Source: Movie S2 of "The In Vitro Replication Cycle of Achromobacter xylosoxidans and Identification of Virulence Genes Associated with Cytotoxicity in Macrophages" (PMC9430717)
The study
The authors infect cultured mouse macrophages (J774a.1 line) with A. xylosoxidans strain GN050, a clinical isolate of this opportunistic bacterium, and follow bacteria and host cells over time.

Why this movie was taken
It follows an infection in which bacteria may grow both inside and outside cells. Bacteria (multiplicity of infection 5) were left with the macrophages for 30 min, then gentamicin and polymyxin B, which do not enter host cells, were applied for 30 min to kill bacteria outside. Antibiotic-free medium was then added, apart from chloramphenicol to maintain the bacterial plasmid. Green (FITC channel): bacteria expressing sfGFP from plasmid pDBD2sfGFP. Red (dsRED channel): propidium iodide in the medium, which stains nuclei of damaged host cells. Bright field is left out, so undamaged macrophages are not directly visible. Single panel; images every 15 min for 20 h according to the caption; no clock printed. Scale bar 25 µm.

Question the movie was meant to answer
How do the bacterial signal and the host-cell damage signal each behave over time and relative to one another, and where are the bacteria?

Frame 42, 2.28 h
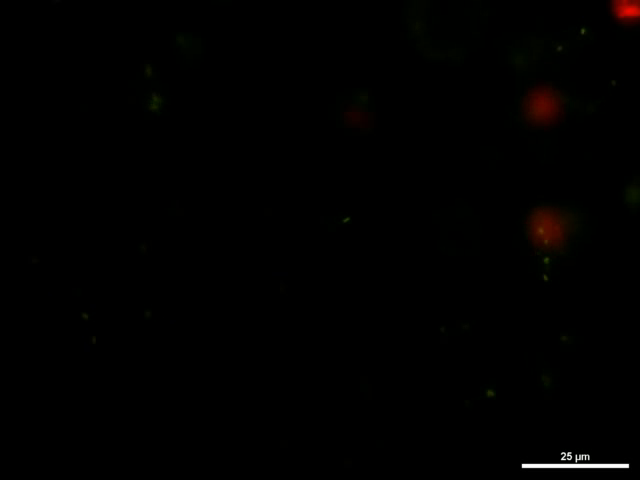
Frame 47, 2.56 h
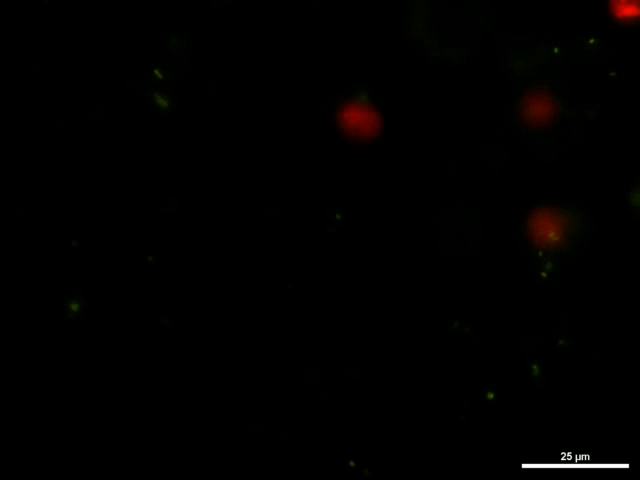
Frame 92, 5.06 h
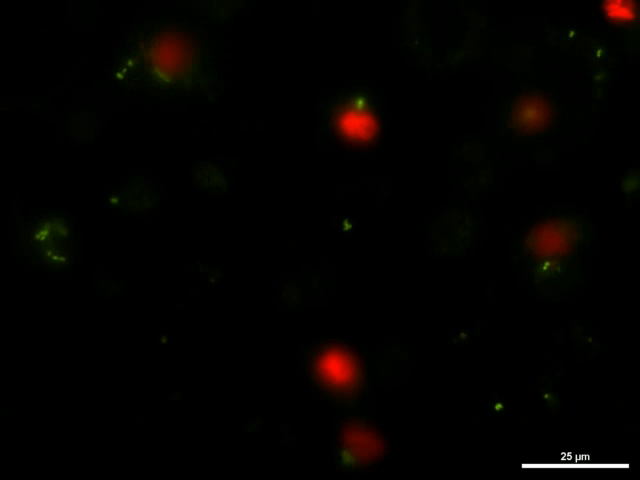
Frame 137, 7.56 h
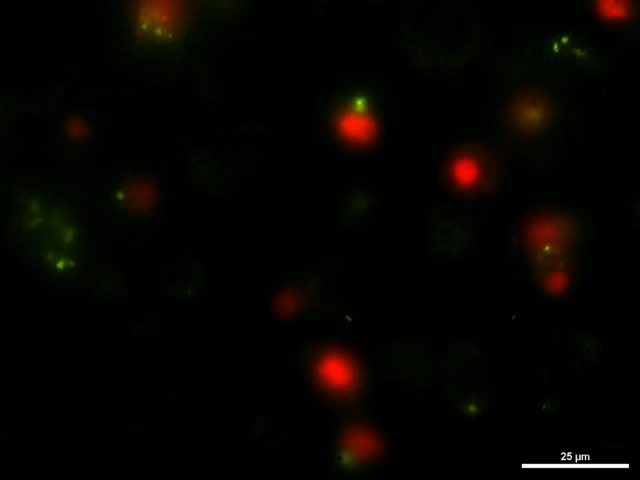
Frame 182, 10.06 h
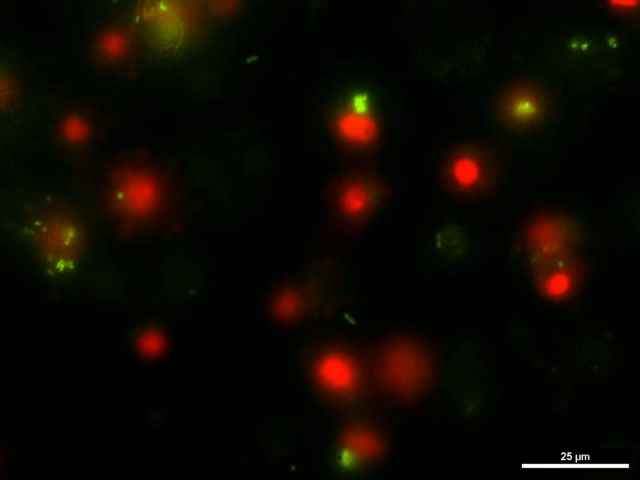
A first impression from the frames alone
Bacteria grow into one rounded mass against the nucleus of hosts that are already permeable, as if a compartment outlives its cell. Seen: three permeable hosts each develop a single compact sfGFP mass directly against one side of the nucleus. The upper-centre mass starts as a faint focus when that nucleus first stains (2.3-2.6 h). It is lumpy at 9.7-12.6 h, then becomes a smooth ovoid by about 14-15 h and keeps enlarging. The open-area colony of the same late period stays loose, with individual rods visible. Known: late phagosomes often gather near the nucleus, and notes cite Achromobacter in a LAMP-1-positive compartment. Inference: a phagosome or membrane remnant may stay closed after the plasma membrane fails and hold dividing bacteria in a pocket. Matrix-bound aggregation on debris, or saturation and glare smoothing the outline, are the main alternatives.

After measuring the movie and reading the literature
Compact bacterial clumps grow on dead macrophages
Bacteria on three dead, leaky macrophages grow into tight clumps beside the nucleus, and one similar clump also grows in the paper's movie where antibiotics stay in the medium, but nothing shows that a sealed pocket protects it.

What cannot be tested comes first: these movies carry no membrane label, unsaturated stack or resistance test, so a sealed compartment is neither shown nor excluded.

The observation holds. Three of three named masses in Movie S2 enlarge beside a propidium-positive nucleus: from 24 to 1202, 66 to 1078 and 15 to 248 pixels. They are fairly compact before saturation (solidity 0.91-0.95). The contrast with the open colony is modest, since that colony itself reads 0.90-0.94 in some frames and blurring raises it from 0.73 to 0.91. The late smooth outline comes with saturation; the upper mass was lobed earlier. In the lower-left corpse the focus appears about 3 h after the host stained, so its founder may have arrived later. At least two other corpses hold scattered patches instead.

Movie S1 shows the same field in bright field. No vacuole of the final size is visible at the sites, and the upper corpse's ghost bleb is on the other side of the nucleus. The paper's TEM shows vacuoles with one to three bacteria. Expanding such a membrane severalfold in a dead cell is implausible (inference). A cohesive microcolony feeding on a corpse is simpler.

The most informative case is in Movies S3/S4, where gentamicin and polymyxin B stay in the medium. One mass, in one of five tracked bacteria-bearing hosts, grows from 63 to 1054 pixels after its host took up PI at 6.6-6.8 h, with a rough volume doubling of 1.75 h against 1.77 h in S2. Foci in two other hosts clearly fade, a third is too weak to judge, and a fourth stays flat. The lower-right focus rose until 11.6 h in an already stained host before fading, so drug action in corpses may be slow. Growth under nominal drug is seen; the reason is untested. A resistant founder fits, as polymyxin heteroresistance is common in Achromobacter. So does drug binding by debris or matrix. Two late extracellular dots gave opposite trends and settle nothing.

The paper reports growth after lysis, and Fig 1E includes one mass unremarked. It states no GFP increase under constant drug, and the Fig 1F crop omits this mass. The nearest known result is M. tuberculosis growing in dead macrophages. I rate this a new case of a known kind, with one unexplained exception in the antibiotic movie.

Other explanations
A. Membrane compartment or tight pocket surviving the plasma membrane (reader's idea). For: S4 mass grows while foci in the left host (both) and lower-right host fade; S4 extracellular dot A does not visibly divide over 16.8-20 h (summed green 1636 to 1961), while an S2 rod becomes a cluster (2408 to 7015 in 5 h). Against: membrane area, no visible vacuole, lobed shape; dots n=2 and dim, and dot B rises 1023 to 1873 in 1.7 h, which favours survival outside. About 15% for a sealed membrane.

B. Resistant founder (S4). For: one growing focus; polymyxin resistance and heteroresistance common in Achromobacter isolates (PMC9927164); genus widely aminoglycoside resistant. Against: both drugs must be defeated; no GN050 passage found there; CFU falls about 10-fold (Fig 1C). About 45% for S4.

C. Drug neutralization or aggregate tolerance (cationic drugs bound by DNA, matrix, debris). Lead only (PMC3572637, abstract). For: the S4 lower-right focus, in a host already PI+ by 5 h, still rises (1433 at 5.6 h to 6305 at 11.6 h) before fading to about 1450, and the mid-host focus stays flat, so drug action in corpses is slow or uneven (haze contributes). About 30% for S4.

D. Saturation or glare alone: rejected for existence and growth, accepted for late smoothness. Under 5% as full account.

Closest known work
Nearest opened: PMC5319838 (matched passages). M. tuberculosis grows inside dead human macrophages, 90 of 92 with positive slopes, faster than extracellularly (24.7 vs 36.1 h). Same: the corpse as growth site. Differs: bacterium, time scale, natural clumping. Left as new: the compact Achromobacter masses (3 in S2) and one growing in the constant-antibiotic movie.
PMC9430717 (source, opened): same system and growth after lysis; does not describe the masses or the antibiotic exception.
PMC9927164 (opened at matched passages): polymyxin heteroresistance in Achromobacter; no macrophages, no GN050 passage returned.
Not opened, abstract openings only: PMC10611922 (organelles retained in pyroptotic corpses), PMC3572637 (extracellular DNA and peptide resistance), PMC4959517 (Group A Streptococcus replicating in PI-negative macrophages).

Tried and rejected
Saturation as the whole cause: rejected (solidity 0.91-0.95 with 0-8 saturated px). Defocus: partly accepted (blurred open colony reaches 0.91). Compact mass as the general fate: rejected (at least 2 corpses with scattered patches). S4 extracellular dots as a resistance test: inconclusive (n=2, opposite trends). Whole-field green: not usable in S4. The S4 right-host focus is weak (peak 33 or less) and sits in haze, so its fading is not firm. S4 mass green before PI entry fluctuates (peak 88, 58, 87), so no pre-PI growth rate is claimed. The area tracker was validated on the visible S2 masses.

